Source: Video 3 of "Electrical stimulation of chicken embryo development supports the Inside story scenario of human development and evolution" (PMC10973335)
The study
The author gives brief electric pulses to the head of living chicken embryos at about day 3 of development (stages HH18-20), and films tissue movements to ask how mechanical tension relates to the shape and posture of the developing head.

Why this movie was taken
It is a side (profile) view of one embryo's head during the electrical stimulation experiment. The embryo is dissected out of its membranes in PBS under a heating stage. Paired tungsten electrodes are brought close to the midbrain, a small pulse is given (generally 20-100 mV, 1 s; the exact value for this movie is not stated), and they are withdrawn. Single panel, transmitted light, no stain or fluorescent marker. Labels in the first frame: bv, brain vesicle; hb, hindbrain; nv, nasal vesicle; e, eye; op, otic pit; map, mandibular primordium; H, heart. Magnification 2X; total time 90 min; no clock or scale bar. When the pulse falls within the movie is not stated.

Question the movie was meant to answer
Does the position or shape of the head and neck change after the stimulation, and if so how and over what time?

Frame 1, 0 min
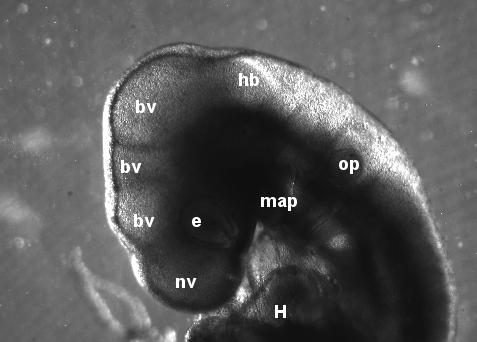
This day-3 chick head is a set of fluid-filled brain vesicles, whose neuroepithelial walls are linked by adherens junctions and contractile actomyosin and lie beneath mesenchyme and surface ectoderm. In chick embryos generally, fluid pressure inflates the closed brain and puts its wall under tension, while uneven growth along the dorsal and ventral sides bends the head at the cranial and cervical flexures. Head posture therefore reflects a balance between wall tension, internal pressure and the stiffness of the surrounding tissue. A brief pulse near the midbrain tests whether suddenly altering that balance moves the head or neck. It could depolarise cells, admit calcium and trigger actomyosin contraction, but that is my guess, and neither voltage nor calcium is reported here.

At the start the head is already strongly flexed: the midbrain region forms the leading bend, the forebrain folds ventrally, and the nasal end lies close to the heart, with a narrow cleft below the mandibular primordium. The brain appears inflated, with smoothly bulging vesicles separated by shallow constrictions. The hindbrain transmits more light, consistent with its thin roof over a wide ventricle, whereas the thicker central head is opaque. No electrodes are visible, so this posture is the reference, although the frame cannot establish whether the pulse has been given.

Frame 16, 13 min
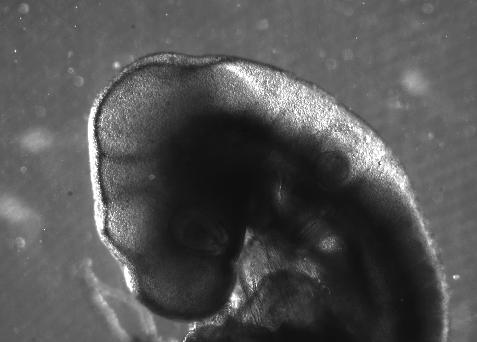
The head, neck and visible trunk tilt 2–3° toward the face as one unit, rather than the brain changing shape. They do so in a single step at the end of this interval: the opening picture is held unchanged until about 12.5 min, so the movie does not show how long the tilt took or what the embryo did before it. The forebrain and midbrain shift forward and downward, and the otic region moves forward with little descent, while debris in the surrounding fluid stays put. Equal turning of head, neck and trunk fits rotation about a point farther down the body.

The cranial flexure, the cleft below the mandibular primordium and the nasal end's spacing from the heart look largely preserved. The vesicles also stay rounded, with no sign of collapse, so there is no evidence of a large pressure loss.

Because the visible parts turn equally, any active bending would have to lie in the trunk, out of view. Passive settling of the dissected embryo could produce the same tilt. With no electrodes or pulse visible, the movement cannot yet be attributed to stimulation.

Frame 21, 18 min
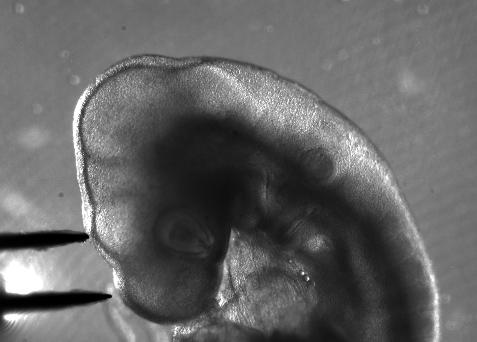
The head's forward tilt continues for about two minutes, by nearly 3° more, then stops. From roughly 15 to 17 min the head holds still, with the flexures and vesicles keeping their form. Because this movement slows and plateaus before any electrodes are in view, it is best taken as the pre-stimulation baseline, probably the dissected embryo relaxing to a new mechanical equilibrium, although an earlier unseen pulse cannot be excluded.

By 18 min the paired electrodes have reached the front of the head, their tips at or very near the surface ectoderm over the forebrain, ahead of the eye. In the same minute the face turns about 2° back away from the chest, with the otic-to-heart tissue turning nearly as much and the dorsal neck less, so this is mainly a small lift of the whole head. Electrode contact or fluid disturbance could lift it this much, so it is not yet evidence of contraction. The wall shows no clear dent or collapse. The clearer eye reflects changed lighting. The frame cannot show whether current has passed, but any response should be judged from here.

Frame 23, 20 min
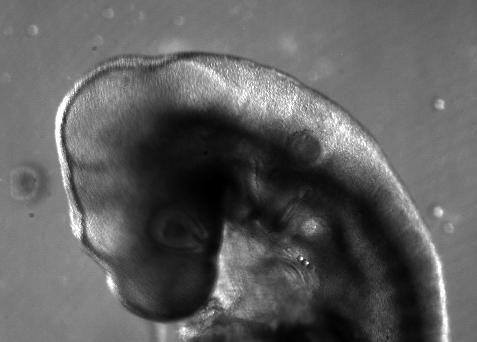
The head, neck and heart swing 5–6° toward the face as one nearly rigid body, so this is probably the embryo being tipped rather than tissue bending itself. While the electrodes are in place, from 18 to 19 min, the head stays essentially still. The swing appears only at 20 min, once they are gone: the midbrain moves forward and slightly down, while the otic region and the heart rise.

A contraction confined to the stimulated forebrain or midbrain should tighten a flexure or change the head-to-heart spacing, yet both are largely preserved. Some of the fluid debris is also rearranged between these two views, so the fluid was probably stirred as the electrodes were withdrawn, and drag or flow could have tipped the loosely supported embryo.

The brain vesicles remain inflated. Their constrictions look slightly sharper, possibly an early rise in wall tension, but focus and lighting changed too. A pulse was probably delivered, though it is not visible, and slower deformation should be judged from this new posture.

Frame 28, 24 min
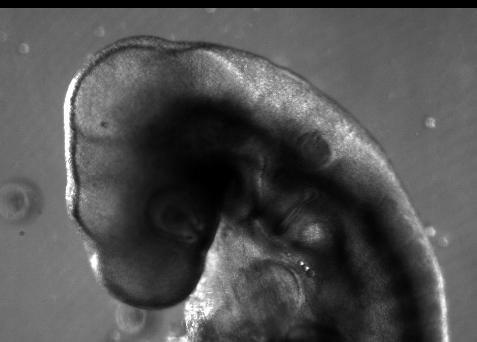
The head now swings back, reversing the forward tilt seen at 20 min, and this time it also opens slightly away from the chest. Progressively from 20 to 24 min, at about 2° per minute, the midbrain moves backward while the eye and nasal end lift and swing outward. The face turns roughly 9°, the pharyngeal arches and heart about 6°, and the dorsal neck only about 4°. The nasal end therefore separates from the heart, and the cleft between them widens.

Most of the motion is still shared rotation, and could be recoil after the electrodes left. The extra few degrees, graded from trunk to face, suggest real bending between head and neck. Dorsal contraction, or pressure straightening the bent tube, could produce it over minutes, though both are guesses, and a slight roll of the embryo could mimic it.

The vesicles stay rounded without clear enlargement. Debris sinks past the re-centred embryo, so the head really rises more than it seems to; relative rotation remains the better evidence of bending.

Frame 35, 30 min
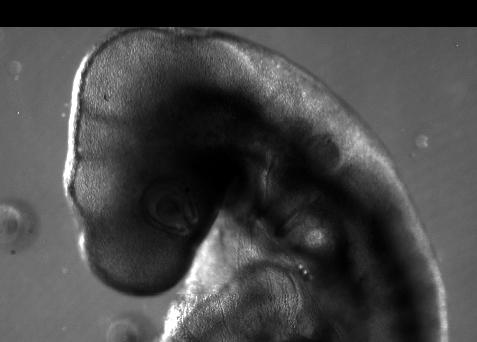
The head keeps extending, lifting away from the chest for six more minutes, but more slowly: about 1.2° per minute now, against about 2° per minute over the previous four. Relative to the fluid debris, the midbrain and forebrain rise most, the otic region moves back and up less, and the lower neck shifts little beyond the common rise. The front of the head turns about 7–8°, the tissue between otic pit and heart about 5°, the dorsal neck about 4°, and the cleft below the mandibular primordium widens again. Most of the movement is therefore still shared tilt, but the neck and cranial flexure are probably opening too, by 2–3°.

This slowing keeps my recoil explanation from 24 min alive: a damped elastic or viscoelastic rebound should fade like this over minutes. Actomyosin tension along the dorsal side, or slow yielding of ventral tissue, could also suit the tempo, though neither is measured, and a slow roll of the embryo remains possible.

The vesicles neither collapse nor clearly swell, so the evidence favours changed posture over gross brain inflation. The midbrain roof now nears the image edge, limiting judgement there.

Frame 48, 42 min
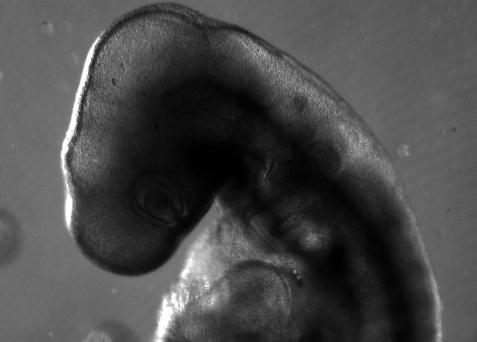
The head is still extending, and over these twelve minutes the bending becomes concentrated between head and neck instead of being shared by the whole embryo. From 30 to 42 min the head turns about 9°, the otic-to-heart tissue about 4° and the dorsal neck only 1°. The pace changes on the way: it sinks to about 0.5° per minute by 36 min, then quickens to about 1.1° per minute by 42 min, just as the neck and trunk stop turning. Relative to fluid debris, the nasal end lifts most and a clear gap opens between it and the heart.

A fading rebound explains the early slowing but not the later quickening, more than 20 minutes after the electrodes left. A second process probably takes over, such as sustained dorsal tension or ventral tissue giving way, though an unstimulated embryo might also unbend in PBS.

The hindbrain roof outline becomes uneven and partly doubled, perhaps because thin roof and ectoderm buckle as the dorsal side shortens. Slight roll could do the same, and the fading of the otic pit and of the bright edge inside the hindbrain makes some roll likely. The midbrain roof, fully visible again, is a smooth dome, so the brain remains inflated; its notch with the hindbrain is hardly deeper than at the start.

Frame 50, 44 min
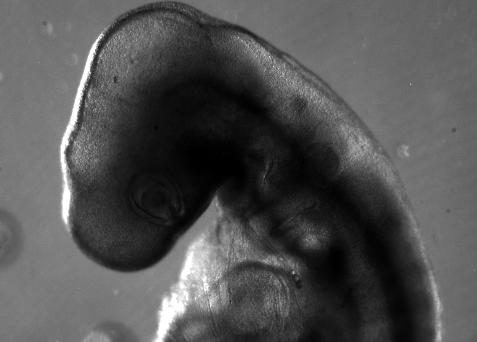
The head keeps extending by about 2° in two minutes, close to the earlier average pace, with bending still concentrated between face and neck. The eye and nasal end lift and swing away from the chest, the midbrain rises only slightly, and the hindbrain and dorsal neck stay almost in place. The fluid debris barely moves or drifts the opposite way, so whole-field drift does not explain the lift. With no plateau about 25 minutes after the electrodes left, slow tissue yielding or sustained tension remains more likely than recoil.

Fine lines running from below the mandibular primordium over the heart are clearer, perhaps because the thin ventral body wall is being pulled taut as the head lifts, though sharper focus could reveal existing folds. A rounded outline beside the hindbrain, probably the otic pit, is also clearer, so its earlier fading may have been partly focus and is weaker evidence for roll than I suggested. The brain vesicles remain inflated, without measurable swelling.

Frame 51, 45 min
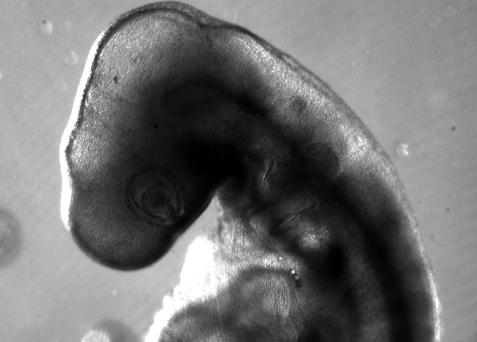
The heart makes the main change here, while head posture barely alters. Its upper outline goes from a rounded dome to a flatter, broader shape reaching farther toward the front of the chest. A chick heart at this stage beats about 2.5 times a second in the intact embryo [PMC3402486], so frames a minute apart probably catch the looped tube in different phases of filling and emptying. A single pair cannot give a rate or rule out a lasting shape change, but if it is beating, the embryo remains physiologically active well after the electrodes left.

The nasal end rises only slightly, much like the fluid debris, and the angle at the neck looks unchanged. At the earlier pace about 1° would be expected, close to the detection limit, so this is not yet a plateau.

The fine lines over the front of the heart fade without the head dropping back, which weakens my suggestion that they showed the ventral wall being pulled taut. The clearer otic outline and pharyngeal cleft accompany brighter lighting, and the brain vesicles remain inflated.

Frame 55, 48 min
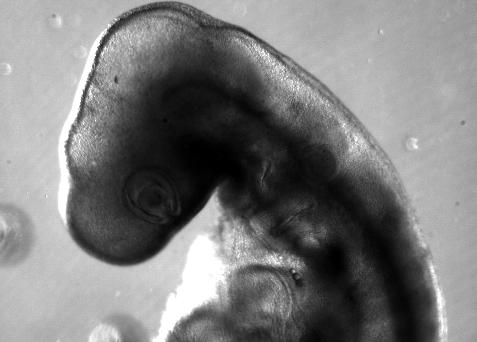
The face keeps extending, though more slowly, while the neck and trunk begin to turn the other way, so this interval gives the clearest evidence yet that the neck itself is bending. The eye and nasal end lift gradually while the midbrain roof hardly rises, and the head turns roughly 2° away from the chest. The tissue between otic pit and heart, the dorsal neck and the visible trunk all turn 1–2° toward the face. A rigid tilt cannot produce opposite rotations; together they open the angle between head and pharynx by about 3°.

The embryo also starts to move forward and down past the debris, and the whole-body swing back toward the face therefore seems to begin here, below the head. Head extension averages about 0.5° per minute, half its 44 min pace, so it is approaching a plateau. Continued tissue yielding, or sustained dorsal tension, still fits; neither is measured. The brain vesicles stay rounded without obvious swelling.

The heart's outline changes between frames and regains a rounded dome by 48 min. This weakens the idea of a lasting shape change at 45 min and supports beating, although sampling is too sparse for a rate.

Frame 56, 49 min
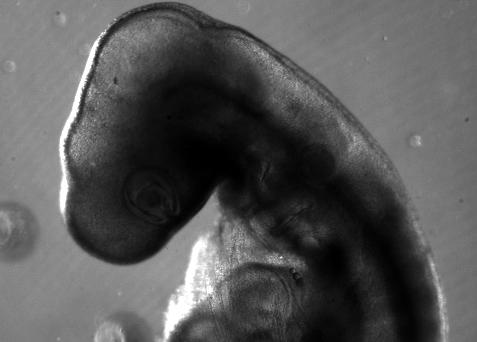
The head holds its orientation over this minute, while the tissue below it goes on turning slightly toward the face. The eye, nasal end, midbrain roof and cleft below the mandibular primordium keep almost the same positions and angles. The dorsal neck and trunk turn less than 1°, close to the detection limit but in the direction already seen at 48 min, so the neck is still opening a little although the face has almost stopped lifting. The view follows the head, so debris drifting past it shows the embryo itself travelling forward and down relative to the dish, not PBS flowing past a fixed embryo.

The heart's upper outline broadens again, and the fine lines across its front return while the head stays still. This further weakens my 44 min idea that these lines showed the ventral wall being pulled taut by head lifting. Heart filling and emptying probably changes how the thin overlying wall folds, though focus and dimmer lighting could also reveal it.

The brain vesicles remain rounded and their constrictions unchanged, with no sign of pressure loss or swelling; the darker tissue reflects lower illumination.

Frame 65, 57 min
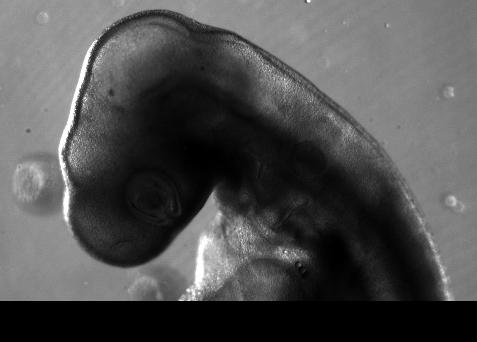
The trunk, neck and pharynx swing about 6° toward the face over these eight minutes, but the head follows by only about 3°, so the neck goes on opening while the body tips. The head holds its orientation until about 52 min and only then begins to turn. The midbrain roof and hindbrain move forward and down, the nasal end sinks relative to the heart, and the lower dorsal neck swings backward. The cleft below the mandibular primordium stays open, and the angle between head and pharynx widens by another 3°, to about 20° more than just after the electrodes left.

Debris shows that the embryo also travels steadily forward and downward as a whole. Settling in the dish, or bending of the trunk out of view, would explain this swing better than renewed contraction within the head. The head's lag means that unbending at the neck has slowed rather than ended: sustained tension or continued tissue yielding could still oppose the tilt, or the head may simply lag a body that is toppling beneath it.

The nasal pit's rim and the otic outline become clearer, perhaps through slight roll or focus. The vesicles remain inflated; the heart is now too cropped to judge.

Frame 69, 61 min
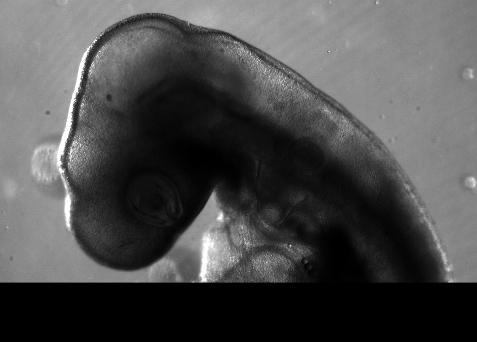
The whole embryo keeps swinging toward its face, steadily and almost as a rigid body, by roughly 2–3° in four minutes. The turn is similar between eye and midbrain and between otic region and heart. The cleft below the mandibular primordium stays about as wide, so the neck neither loses its earlier extension nor visibly gains more.

Relative to debris that keeps its own spacing, the head also travels steadily forward and downward, much farther than it tilts. Together these movements fit one swing about a distant pivot in the trunk, out of view. Trunk bending or slow toppling of the dissected body would produce this; I cannot separate them. This refines my 57 min reading: settling need not include a separate slide.

The vesicles stay rounded and their boundary constrictions look unchanged, giving no sign of pressure loss or new contraction in the head wall. Pharyngeal clefts and the heart's outline are clearer, probably through focus or slight roll.

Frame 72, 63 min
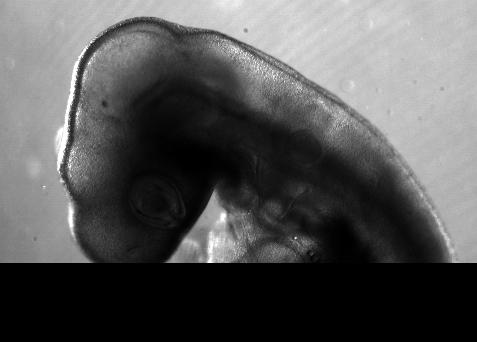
The whole embryo keeps tipping toward its face, probably faster than before: roughly 3–5° in these two minutes, against 2–3° over the previous four. The midbrain moves forward and down, while the otic region rises and the nasal end and heart front swing backward within the re-aligned image. Head and otic-to-heart tissue turn by similar amounts and the cleft below the mandibular primordium keeps its width, so the neck is neither flexing back nor extending further.

Relative to debris, the head travels forward and down, partly covering a floating particle ahead of the forebrain. This travel and the modest turn together still place the pivot behind and below the head, in the unseen trunk. A steady or quickening swing fits toppling of the dissected body better than a decaying elastic recoil, although active trunk bending remains possible.

The vesicles stay rounded and their constrictions unchanged, giving no sign of a fresh contraction or pressure loss in the brain wall. The nasal tip is now cropped.

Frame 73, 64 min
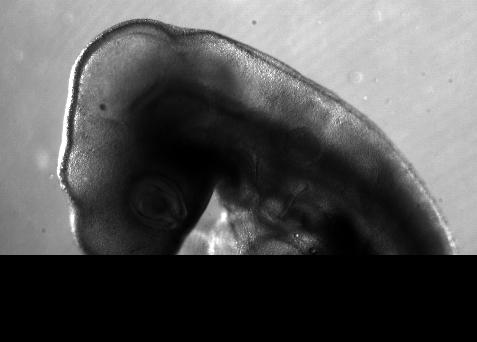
The embryo keeps tipping toward its face as one body, turning about 2° in this minute, so the quicker pace seen at 63 min is sustained rather than slowing. The midbrain dips forward while the heart and pharyngeal arches rise slightly within the re-aligned image. The line from eye to midbrain and the line from eye to heart turn by similar amounts, and the cleft below the mandibular primordium stays open. The neck therefore neither flexes back nor extends measurably.

Relative to debris, the head travels forward and down, and the floating particle ahead of the forebrain is now hidden by it. The travel and turn again place the pivot below the visible neck, in the trunk. Gravity toppling the unsupported body is still my favoured guess; active trunk bending cannot be excluded.

The brain vesicles remain rounded, with the midbrain–hindbrain notch preserved. This late swing is thus weak evidence for any response in the stimulated brain wall itself.

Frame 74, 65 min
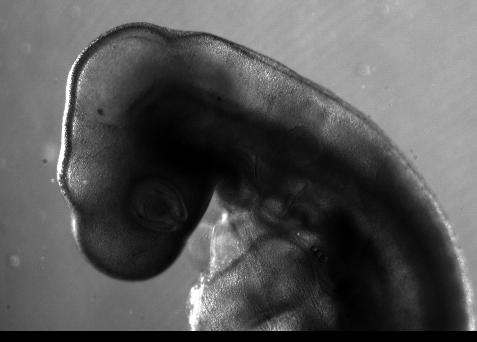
The whole embryo tips toward its face by about another 1–2°, a pace similar to or slightly slower than the previous minute. The midbrain roof and its boundary notch move forward and down relative to the eye, while the pharyngeal tissue beside the heart turns by nearly the same amount. The neck therefore still behaves as a passive link, which fits trunk toppling or unseen trunk bending better than contraction in the head.

Re-centring brings the nasal end and heart front back into view. A broad gap separates the rounded nasal end from the heart, so the late tilt has not folded the face back onto the chest. The brain vesicles remain inflated.

A few dark specks jump with the image border at this re-centring, so they lie on the optics. Bright debris in the dish does not jump; it keeps slipping backward and upward past the head at the pace of the previous minute. The embryo's forward and downward travel is therefore real, and it continues together with the rotation.

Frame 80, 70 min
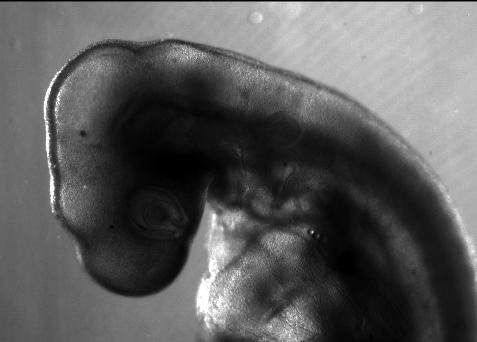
The embryo tips toward its face by another 10–11°, still almost as a rigid body, but more than half of this comes in a single step. The pace is roughly 1.3° per minute until 68 min, then the body swings about 6° within a minute and slows to about 0.5° per minute by 70 min. In that step the head, otic-to-heart tissue and dorsal neck turn equally, and the cleft below the mandibular primordium stays open. The neck therefore keeps its earlier extension.

The step coincides with an abrupt repositioning of the field that brings more of the heart and trunk into view. Movement of the dish probably jolted the loosely supported embryo; slipping of the trunk is another possibility. Either fits better than sudden contraction, which should bend one region more than another. A pause after the step also weakens my 63 min picture of smoothly quickening toppling.

The vesicles remain inflated. The hindbrain roof now stands above the midbrain–hindbrain notch, but the rotation alone largely explains this, so it is not evidence of new wall constriction.

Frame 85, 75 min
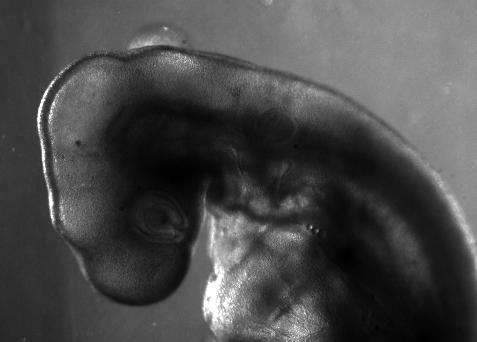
The embryo resumes its slow tip toward the face, about 3–5° in five minutes, close to the pace before the jolt. The lines from eye to otic outline and from otic outline to heart turn by similar amounts, and the cleft below the mandibular primordium stays open, so the neck keeps its earlier extension. The halt at 70 min was therefore only a brief pause. A steady drift on both sides of the step fits slow settling or trunk bending better than a head contraction.

A rounded, translucent body gradually emerges beyond the hindbrain roof. The roof's outline runs unbroken in front of it and the ventricles stay inflated, so it is probably a droplet or debris uncovered as the head descends, rather than leaking ventricular fluid; a bleb on the far side cannot be excluded.

The groove ahead of the eye looks shallower because a thin surface layer, probably ectoderm, now spans it in profile. The underlying brain-wall constriction persists, so slight roll is likelier than forebrain swelling.

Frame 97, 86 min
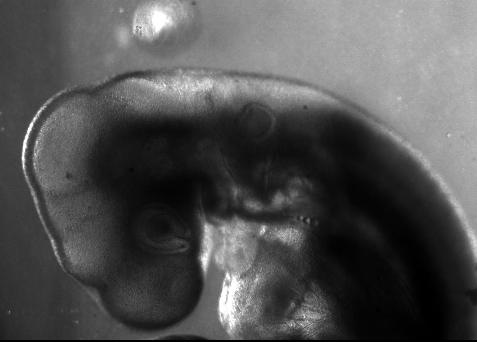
The head keeps turning toward the face, at about 1° per minute and slightly faster by the end, but the body no longer moves quite rigidly. The eye and midbrain turn together by about 12°, the tissue between otic pit and heart by about 10°, and the dorsal neck and trunk by 6–8°. The upper part of the cleft beside the face narrows slightly. The neck is therefore probably curling again and giving back about 3° of its earlier extension, mostly after 80 min. Slow relaxation of the tissue, gravity or ventral tension could each do this, and they cannot be separated here. Eye-to-otic spacing shrinks by about 3%, so some roll may exaggerate the bend.

The hindbrain outline flattens behind the midbrain notch, and the notch itself becomes shallower. A bright oblique edge reappears inside the hindbrain. It was there from 0 to 24 min and faded while the head was extended, so it is probably a standing boundary of the roof or wall coming back into view rather than a new buckle. The midbrain stays rounded, with no sign of collapse.

Clear fluid now separates the translucent body from the hindbrain, which argues against the attached bleb I left open at 75 min.

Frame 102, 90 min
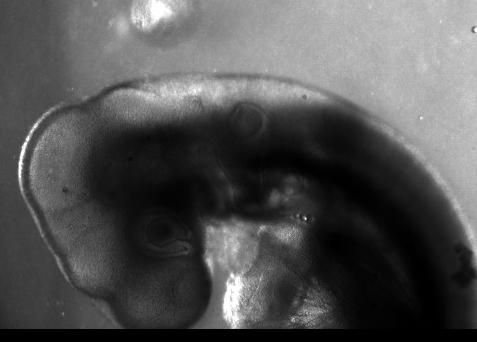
The head turns another 6° toward the face by the end of the movie, while the otic-to-heart tissue, dorsal neck and trunk turn only about 3°. The neck therefore curls by nearly 3° more in these four minutes, faster than before, and the whole-body tip is slowing. The narrow upper cleft closes further as the face comes against the pharyngeal tissue, which fits this curling, although roll could overlap them. With the body nearly at rest, relaxation of the neck or gravity on the head could each account for it.

The midbrain and hindbrain remain inflated. The bright edge inside the hindbrain persists without spreading, and the midbrain–hindbrain notch is now shallower than at the start.

Overall, after the electrodes left, the angle between head and pharynx opened by about 16° in half an hour and 20° by about an hour into the movie. The trunk tipped forward from about 45 min and the head from about 52 min, and the neck then gave back 5–6° in the last ten minutes. The tempo suits slow tissue mechanics or settling, and this movie alone cannot assign either phase to the pulse.

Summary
The day-3 chick head is a bent, fluid-filled neural tube whose posture depends on wall tension, fluid pressure and surrounding tissue stiffness. The wall's actomyosin can probably alter that tension, though none of these was measured.

The opening picture is held until about 13 min. The embryo then tilted about 6° toward its face and settled by 15–17 min. Electrodes touched or nearly touched the forebrain surface at 18–19 min and were gone by 20 min, when the embryo swung 5–6° forward, almost rigidly. From 20 to 49 min the face turned about 29° away from the chest. It began at 2° per minute as largely shared rotation, slowed to 0.5° by 36 min, then quickened to about 1° by 42 min with bending concentrated between head and neck. From about 45 min the trunk and neck turned back toward the face; the head followed from about 52 min, and from about 60 to 80 min all moved nearly rigidly, with a 6° step near 69 min that was probably a jolt. In the last ten minutes the neck recurled by 5–6°.

The vesicles stayed inflated, and changing heart outlines suggest beating. Slow tissue mechanics, settling or sustained tension could each explain the tempo.

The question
Yes for posture, unresolved for cause. After the electrodes leave, the head lifts away from the chest within minutes. The angle between head and pharynx opens by about 16° in half an hour and about 20° by 61 min. It then holds while the whole embryo tips forward, and about 15° remains at 90 min. Head shape changes far less: the vesicles stay rounded, and the midbrain–hindbrain notch hardly deepens before becoming shallower than at the start.

The pulse itself is invisible, movement preceded electrode contact, and handling, roll and settling remain possible. In the paper's companion movie of an embryo given no stimulation (Video 19), the head also extends relative to the pharynx, by about 7–8° over a nominal 90 min; its caption attributes this to handling. The opening here is larger and faster, which is compatible with an effect of the pulse, but one embryo of each kind cannot establish it.

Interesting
1. Head extension has two phases: a fading one until about 36 min, shared with neck and trunk, then a quickening one confined to the head. The first could be recoil; the second probably needs another process, such as dorsal tension or ventral yielding. I am fairly sure of the change of pace, but not its cause. Blebbistatin, in stimulated and sham embryos, should spare recoil and reduce an active second phase.

2. The eye-to-otic distance rises by roughly 10–15% by 49 min, then falls back by 90 min. This chord could track reversible opening of the flexures, accompanying the neck movement. Confidence in that reading is low to moderate, because roll changes projected length. Three-dimensional landmark tracking in trunk-anchored embryos would separate them.

3. A bright oblique edge inside the hindbrain is clear from 0 to 24 min, fades while the head is extended, and returns by 86 min, whereas the roof outline is partly doubled between. The thin roof may buckle and relax as dorsal tension changes, or roll may hide and expose a standing edge. Roll seems likelier, because the edge returns in a similar place as the head flexes. Optical sectioning with ventricular pressure measurement would test it.

